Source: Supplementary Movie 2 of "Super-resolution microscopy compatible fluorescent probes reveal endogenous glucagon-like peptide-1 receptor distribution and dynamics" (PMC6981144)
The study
The authors make fluorescent peptide labels (LUXendins), based on the GLP1R antagonist Exendin4(9–39) and carrying different dyes, and test them for imaging GLP1R in cells and tissue with several kinds of microscopy.

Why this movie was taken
It is part of the single-molecule tests, in which two far-red probes were each tried in live cells. This one uses LUXendin645 (dye Cy5). CHO-K1 cells stably expressing human SNAP-tagged GLP1R were labelled with 100 pM probe for 20 min, a low dose chosen so that only some of the receptors are labelled, then washed and imaged at 37 °C by TIRF microscopy, which lights only the thin layer next to the coverslip. No receptor agonist is described as added. Single greyscale channel, one panel: bright signal is far-red probe fluorescence (637 nm laser). 100 frames, 256 × 256 pixels, 95 nm per pixel (field about 24 µm wide). The supplement gives 20 frames per second; the methods give 60 ms exposure, so the exact real interval is uncertain. No clock or scale bar is printed.

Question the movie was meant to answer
Can individual labelled receptors be seen and followed with this probe, and how does the signal behave over the recording?

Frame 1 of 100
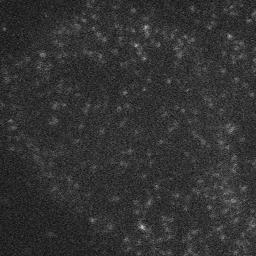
GLP1R is a class B G protein-coupled receptor that spans the plasma membrane. In pancreatic beta cells, GLP-1 binding drives Gs signalling and cAMP production, which boosts insulin release, and agonist-bound receptors are then rapidly internalised. Here CHO-K1 cells carry the human receptor, and LUXendin645 marks it from outside. The peptide lacks the N-terminal residues of exendin-4 that activate the receptor, and a related Exendin(9–39) ligand was not internalised by beta-cell-derived cells (PMC5245897). Labelled receptors should therefore stay at the surface. In earlier tracking of unstimulated GLP1R in CHO-K1 cells, about half the receptors diffused freely, a third were confined and 14% were immobile (PMC6716783). The recording tests whether single receptors can be followed before Cy5 bleaches or the probe leaves.

At this moment the basal membrane carries around two hundred separate, roughly diffraction-sized spots, less than one per square micrometre. Most are similarly dim, consistent with one or a few dyes each. The few brighter ones could be receptors close together, small clusters or endocytic structures. Spots stop almost completely beyond a faint oblique band near the lower-left corner, probably the cell margin. Bare glass therefore seems to hold little probe, and most of the signal follows the cell. Spots crowd along the upper part of the cell and into haze at the lower right, where receptors may be denser or moving during the exposure. One frame cannot show mobility or prove single molecules; that needs tracks and single-step losses.

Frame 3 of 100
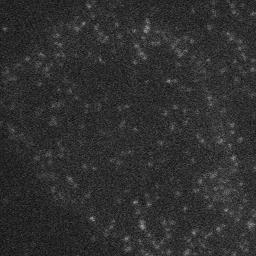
Labelled receptors move within the basal membrane over these two frame steps, roughly a tenth of a second, mostly by small amounts. Many spots can be found again within 0.1 to 0.2 µm, about what GPCRs diffusing at roughly 0.1 µm²/s would cover (measured for dopamine D2 receptors in CHO cells, PMC5018964, and for PTH1R, another class B receptor, PMC11615292). The spot near the cell's lower-left margin and the close groups in the upper part of the cell stay within a few hundred nanometres, but over so short a time freely diffusing receptors would too, so they cannot yet be called held. Other dim spots cannot be matched with confidence, since noise, crowding and Cy5 blinking scramble them.

The brightest spot, near the lower edge, dims and becomes elongated. This favours several fluorophores close together over one receptor, perhaps separating or losing one dye's emission.

The receptors' far-red signal is already falling. Fluorescence above background drops by nearly a fifth, while the number of resolvable spots hardly changes, so much of the first loss is from diffuse signal. Cy5 entering dark states or bleaching under the laser is the likeliest cause, because internalisation would be far too slow.

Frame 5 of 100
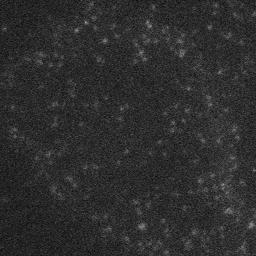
Labelled receptors still move too little over two frame steps to be sorted safely into held and free. Two neighbours about 0.6 µm apart on the right side of the cell keep roughly the same places, as does the tight group near the top, but free diffusion at 0.1 µm²/s would carry each only about 0.2 µm in this time, so longer tracks are needed before confinement is claimed. Right of centre, a bright dot goes dark within one frame without shifting first. A neighbour about 2 µm away, already present but dim, then brightens in place. These are two separate dyes changing emission, not one receptor jumping, and the sudden loss fits a single Cy5 bleaching or entering a dark state.

The spot at the lower-left margin barely moves but fades over two steps almost to background; Cy5 blinking or bleaching fits better than diffusion. The brightest spot near the lower edge is compact again in the same place, so its elongation was not lasting separation; several dyes close together remain likely.

The overall signal keeps falling: fluorescence above background is now more than a quarter below that of the first frame. This affects the crowded regions and the cell's centre alike, as expected of dye loss under the laser.

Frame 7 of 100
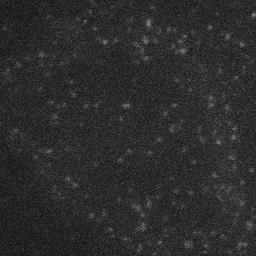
Labelled receptors remain a mixture of trackable and flickering molecules, and this interval shows how briefly some can be followed. The pair on the right side of the cell, and another near the left margin, keep nearly the same positions through all three frames, although slow free diffusion over so short a time would look much the same.

Right of centre, two spots about 0.7 µm apart give way to one elongated signal, then a single broad spot. Two receptors may have drifted together, but one dye going dark would look much the same. Even a true meeting would not show dimerisation, because spots closer than about 0.25 µm blur into one.

In the crowded lower-right region, a bright spot dims and is then lost over two steps, so bleaching, blinking or movement is likelier than endocytosis, which usually takes seconds or longer. The bright spot near the lower edge dims again in place, now at less than half its starting brightness, as expected if a group of several dyes is losing emitters. The upper group is not rigid either: its position persists while its spots trade brightness.

Across the cell, about a third of the far-red signal above background has gone since the first frame, so dye loss is general and not confined to these spots.

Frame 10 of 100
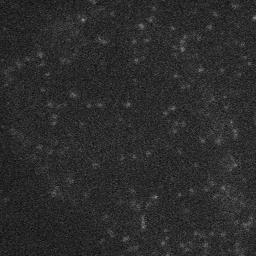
Labelled receptors near the top of the cell now give the clearest sign of membrane diffusion so far. One spot resolves into two over three steps, leaving signals about 1 µm apart; one has shifted roughly 0.7 µm. The likeliest reading is two receptors that lay within one optical blur moving apart, though crowding there allows mislinking. If the link is right, this receptor outpaces the 0.1 µm²/s expected of a typical GPCR, and the upper group is not a fixed cluster.

A central receptor signal stays within about 0.2 µm, but free diffusion would carry it only 0.2 to 0.3 µm in this time, so confinement is not shown. On the right side, a close pair becomes one fading spot within a step, so one dye may have gone dark or the pair blurred together. Nearby, another spot brightens in place, fitting Cy5 recovery or a receptor slowing down.

The lower-edge signal stretches to about 1 µm and stays so for two frames. That weakens a single trapped cluster or glass-bound probe and favours several receptors.

Far-red signal above background is now about 40% below its starting level, and resolvable spots are clearly fewer, so net dye loss is already under way.

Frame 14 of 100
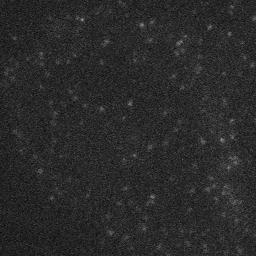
Labelled receptors now behave as expected of a population that mostly diffuses slowly, with longer tracks and steady dye loss. The central receptor and its left neighbour have each shifted by about 0.2 to 0.5 µm, the distance free diffusion at roughly 0.1 µm²/s would give over four steps, so neither needs a trap. The central one also dims and recovers, fitting a flickering dye, although noise or movement out of the thin TIRF layer could do the same. On the right side, one receptor stays close to its place while its neighbour shifts about 0.4 µm away, so drift of the stage or whole cell is not the cause; chance differences between random walks may be enough.

Left of centre, a broad spot gives way to two dimmer ones that remain about 0.7 µm apart, probably two receptors that had been blurred together. This does not show that a dimer broke up. The lower-edge signal also resolves into separate weaker spots, supporting several receptors over one fixed particle. One spot near the upper right appears abruptly and then holds still to within about 0.05 µm, so a dye leaving a dark state on an immobile receptor is plausible.

About half of the resolvable spots seen at the start are now gone, and the signal above background is down by more than 40%, so net loss of emitting Cy5 is clear.

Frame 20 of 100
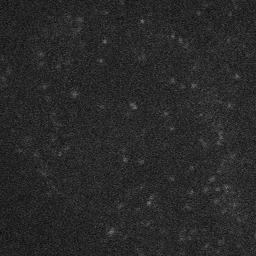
Labelled receptors give a longer view of two neighbours approaching and separating, followed by probable loss of emission from one. Right of centre, where two spots earlier blurred into one, two receptors about 0.8 µm apart close to about 0.5 µm in one step and then part to about 1.2 µm over the next three. Most of that comes from one receptor moving away while the other stays near its starting place. The mover then drops out in one step, so its Cy5 probably bleached or blinked, though mislinking is possible. Repeated approach and parting fits two independent random walks in a shared patch of membrane.

The central receptor and the one near the top each shift about 0.3 to 0.4 µm over six steps, which is what free diffusion at about 0.1 µm²/s would give, so they are mobile and not held. A lower-edge signal stays put while its brightness and breadth vary, which suits several dyes or receptors close together. An upper-right receptor holds nearly still for seven frames and then vanishes in one step, which fits dye loss better than diffusion.

Only about a third of the starting spots remain, the signal above background has halved, and the lower-right haze is weaker. Spots are as sharp as before, so defocus is unlikely, and Exendin(9–39) stays bound for minutes (PMC13181479). Cy5 bleaching and dark states are the best explanation.

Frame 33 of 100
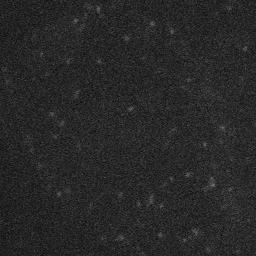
Labelled receptors can now be followed for long enough to separate the truly held from the merely slow. One receptor right of the lower centre stays within about 0.1 µm throughout these 13 frame steps, roughly 0.65 to 0.8 s. Free diffusion at 0.1 µm²/s would carry it about half a micrometre, so it is strongly confined, or its probe is on glass, although glass beyond the cell margin has almost no spots. Another, right of centre, brightens for a few frames and then nearly fades in place, fitting Cy5 flicker or small changes in depth.

The central signal, which looked like one receptor, resolves into two spots 0.6 to 0.9 µm apart that coexist for about ten frames, with a third close by for several of them. At least two, and probably three, labelled receptors share this patch of membrane. One remains by the end, slightly elongated, after the others go dark or leave, so earlier long residence there need not belong to a single molecule.

On the left, two receptors about 1.2 µm apart become brighter and hold their spacing for several frames. New detections continue elsewhere, but losses outnumber them: about a fifth of the starting spots remain and the lower-right haze has thinned further, as expected of cumulative Cy5 loss.

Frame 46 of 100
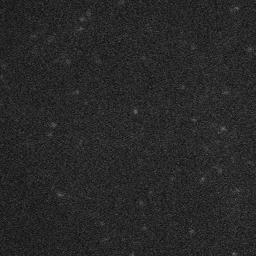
Labelled receptors show stops and starts that ordinary diffusion can produce. The last central receptor stays within about 0.2 µm for several frame steps, shifts about 0.45 µm over the next few, then stays close to one place again, now compact and bright. Its net shift of about half a micrometre is what free diffusion at roughly 0.1 µm²/s would give over this interval, so a passing trap is possible but not needed; what it does rule out is probe stuck to glass. Right of the lower centre, one receptor moves about 1 µm over ten steps, pauses and is lost, while its neighbour stays within about 0.1 µm throughout, so neither stage nor cell drift explains the motion.

On the right side, two signals close from about 1 to 0.6 µm and briefly form one elongated signal, after which one drops out. The survivor was already brightening before they touched and stays brighter than it began, so the two approached but fusion is not shown, and this is not proof of dimerisation.

Near the top, a signal disappears and returns in the same place several times, suggesting Cy5 blinking on a held receptor. Fewer bright spots and a weaker lower-edge signal show that net loss of emitting dyes continues.

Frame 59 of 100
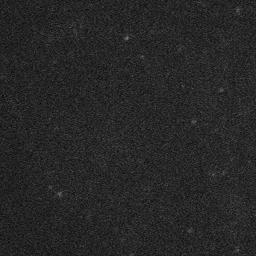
Labelled receptors keep going dark faster than new ones appear, leaving about half the spots seen 0.65 to 0.8 s ago. The central signal, compact and bright, is lost within two frame steps and does not return in this interval. At the lower right, another stays within a few tenths of a micrometre for several frames and then vanishes just as abruptly. Loss of Cy5 emission fits best. Survivors stay sharp and bright, which argues against defocus. Exendin(9–39) leaves GLP1R with a half-time of about five and a half minutes (PMC13181479), so unbinding should have removed less than 1% of the probe by now.

What remains is a mixture. Those near the lower-left margin and right of centre stay within about 0.1 to 0.3 µm throughout, less than free diffusion would allow, so they are confined or, for the stillest, on glass. Others, on the right side and near the lower edge, wander by several tenths of a micrometre. The survivors therefore give no sign that the population has slowed.

Near the top, a new signal appears, nearly disappears, then returns brighter within about 0.2 to 0.3 µm, probably one blinking dye, though two passing receptors are possible.

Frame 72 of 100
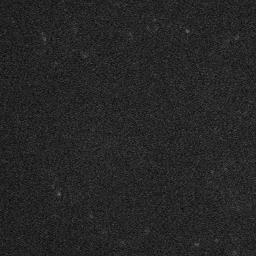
Labelled receptors that are held in place now show clearly how Cy5 behaves. The receptor right of centre stays within about 0.1 µm and keeps much the same brightness through several frames, then disappears in one step without drifting or fading first. This fits one dye bleaching or entering a long dark state better than endocytosis or defocus.

The bright receptor at the lower-left margin lasts the whole interval within about 0.2 µm, dimming and recovering in place. A weaker one near the lower edge also drops out and returns within about 0.2 µm, so blinking on a confined receptor is likely, though probe on glass would look similar.

Late on, a receptor appears near the upper right and shifts about 0.4 µm over four steps, a normal distance for free diffusion, so mobile receptors can still be seen and followed. Others emerge at the upper left, probably through dye recovery or receptors slowing enough to be detected. The number of visible receptors now fluctuates around a low, nearly steady level, with appearances roughly replacing losses. Once most dyes are dark, reversible blinking therefore accounts for much of what is seen, alongside continued bleaching.

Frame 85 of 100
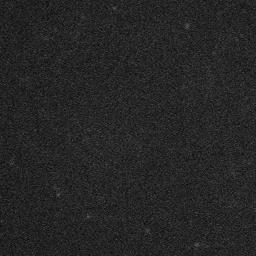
Labelled receptors still visible are few, and several of them are held. Those at the lower-left margin, below the cell's centre and in its lower-right region stay within about 0.1 to 0.2 µm for 13 frame steps, roughly 0.65 to 0.8 s. Free diffusion would carry them about half a micrometre, so they are confined or, for the stillest, possibly probe on glass.

Right of upper centre, a receptor lights up again within 0.1 µm of a site where a dye had blinked for much of the recording before staying dark over most of the past second. Return to so exact a place is the best evidence yet that Cy5 can spend a long time dark and recover on an immobile receptor.

The upper-right receptor dims, recovers and shifts about 0.5 µm against the fixed set, so drift of the stage or whole cell is unlikely; the distance fits diffusion. Near the lower edge, one signal drops out and returns within about 0.3 µm, more evidence for blinking. The upper-left receptors fade to near background, and one of them flickers back weakly. The number of visible receptors stays low and roughly steady, with returns about matching losses; net bleaching is now slow because few dyes are left to lose.

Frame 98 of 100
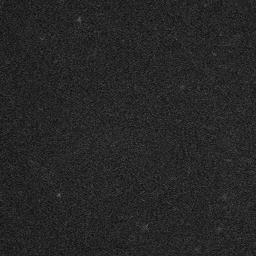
The labelled receptors are near the end of their useful signal: a handful of spots remain where there were about two hundred, consistent with cumulative Cy5 bleaching and dark states. The receptor at the lower-left margin is the most durable, holding within about 0.1 µm throughout, so it is strongly confined or its probe is on glass.

The lower-right receptor, held for the whole previous interval, now moves about 0.6 µm in seven steps and partly back, dimming but still faintly visible at the end. Release from a temporary hold in a living membrane fits this well and rules out probe on glass. The upper-right receptor shifts about 0.4 µm and goes dark within four steps. On the right side, a signal appears and one about 1 µm away follows, but with a dimmer spot left near the first site, two receptors are as likely as one fast mover.

Some darkness is reversible: the receptor right of upper centre stays lit for several frames, goes dark and faintly returns in place, and an upper-left one flickers repeatedly near one site. Single receptors, both held and mobile, can therefore be followed, but most only for tenths of a second before the dye goes dark.

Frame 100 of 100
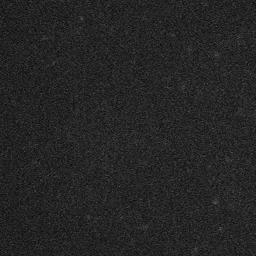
The longest-lived labelled receptor has now gone dark. The one at the lower-left margin is distinct, then absent in the next frame and still absent in the last, with no sideways shift first. Loss in a single step fits one Cy5 dye bleaching on a confined receptor or on glass-bound probe. It had dimmed at times but stayed visible for seconds before this, which makes bleaching likely, though two dark frames cannot prove the loss permanent.

A few receptors still emit. The one right of upper centre stays within about 0.1 µm, while those near the top left and upper right shift about 0.2 µm, within the range of membrane diffusion plus localisation error. The lower-edge signal dims in place. A spot appears at the lower right in the last frame, about 1 µm from a faint earlier one, more likely a different dye than one fast receptor.

Overall, the probe lets individual receptors be followed, both mobile and held, but blinking and bleaching cut most tracks short. Nothing here shows internalisation.

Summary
GLP1R spans the plasma membrane. LUXendin645 binds it from outside without being expected to activate it, so labelled receptors should stay at the surface. At the start, around two hundred separate labelled receptors or small groups lie in the basal membrane of the CHO-K1 cells, with a denser haze at the lower right and almost none on bare glass. Far-red signal falls from the first frames: about a fifth of the signal above background is gone by frame 3, about half of the resolvable spots by frame 14 to 16 (0.7 to 1 s), and about four fifths by frame 33 (1.6 to 1.9 s). Meanwhile most trackable receptors wander slowly, at a median of roughly 0.06 to 0.07 µm²/s, and about one in seven hardly moves. Two neighbours separate by frame 20, and the central receptor moves about half a micrometre between frames 33 and 46 before going dark. From about frame 60 (3 to 3.6 s) a low, nearly steady number remains, with signals flickering back in place, and only a handful are left at frame 100 (about 5 to 6 s). Cy5 bleaching, mixed with reversible dark states, explains this best. Unbinding takes minutes for Exendin(9–39) (PMC13181479), spots stay sharp, and no internalisation is seen.

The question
Largely yes. Sparse, diffraction-sized signals can be seen from frame 1, and many can be followed for tenths of a second, some for seconds. The longest, at the lower-left margin, stays within about 0.1 µm from around frame 21 to frame 98. Abrupt loss without drift (frames 3 to 4, 67 to 68 and 98 to 99) supports single dyes, as do flickers in place: one site right of upper centre blinks through much of frames 2 to 47, is mostly dark until 76, and lights again in frames 76 to 90 and 98 to 100. Displacements grow nearly in proportion to time, as in free diffusion. The rates resemble those of other GPCRs (PMC5018964, PMC11615292), and the immobile share is close to the 14% reported for unstimulated GLP1R in CHO-K1 cells (PMC6716783). The limit is the dye. In the authors' companion recording with LUXendin651, spots took roughly ten times as many frames to halve, although settings may differ. Fast receptors may be missed or blurred, and without a receptor-free control specificity remains unproven, although the nearly empty glass supports it.

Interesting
Confinement may be temporary. The lower-right receptor stayed within about 0.15 µm in frames 72 to 85, then moved about 0.6 µm in seven steps. Cortex or coated structures could hold unstimulated receptors briefly. I am moderately sure for this one; the central signal's pause and shift (frames 33 to 46) could be ordinary diffusion. Tracking with latrunculin, or alongside labelled clathrin, would test it.

Some receptors meet or separate. One pair right of centre blurs together around frames 6 to 7, and two receptors there approach and part again in frames 14 to 18. This could be transient association or chance overlap, and I have low confidence that it is association: in CHO cells even a monomeric control protein overlaps by chance for about 0.2 s (PMC5018964). Two-colour labelling against such a control would distinguish them.

The brightest early signals exceed most later ones, and the lower-edge one resolved into several. Small receptor clusters, or locally dense membrane, may exist before any agonist. I have low to moderate confidence, because uneven illumination or chance crowding at the high starting density could contribute. Bleaching-step counts in fixed cells, with receptor-free cells as a control, would test this.

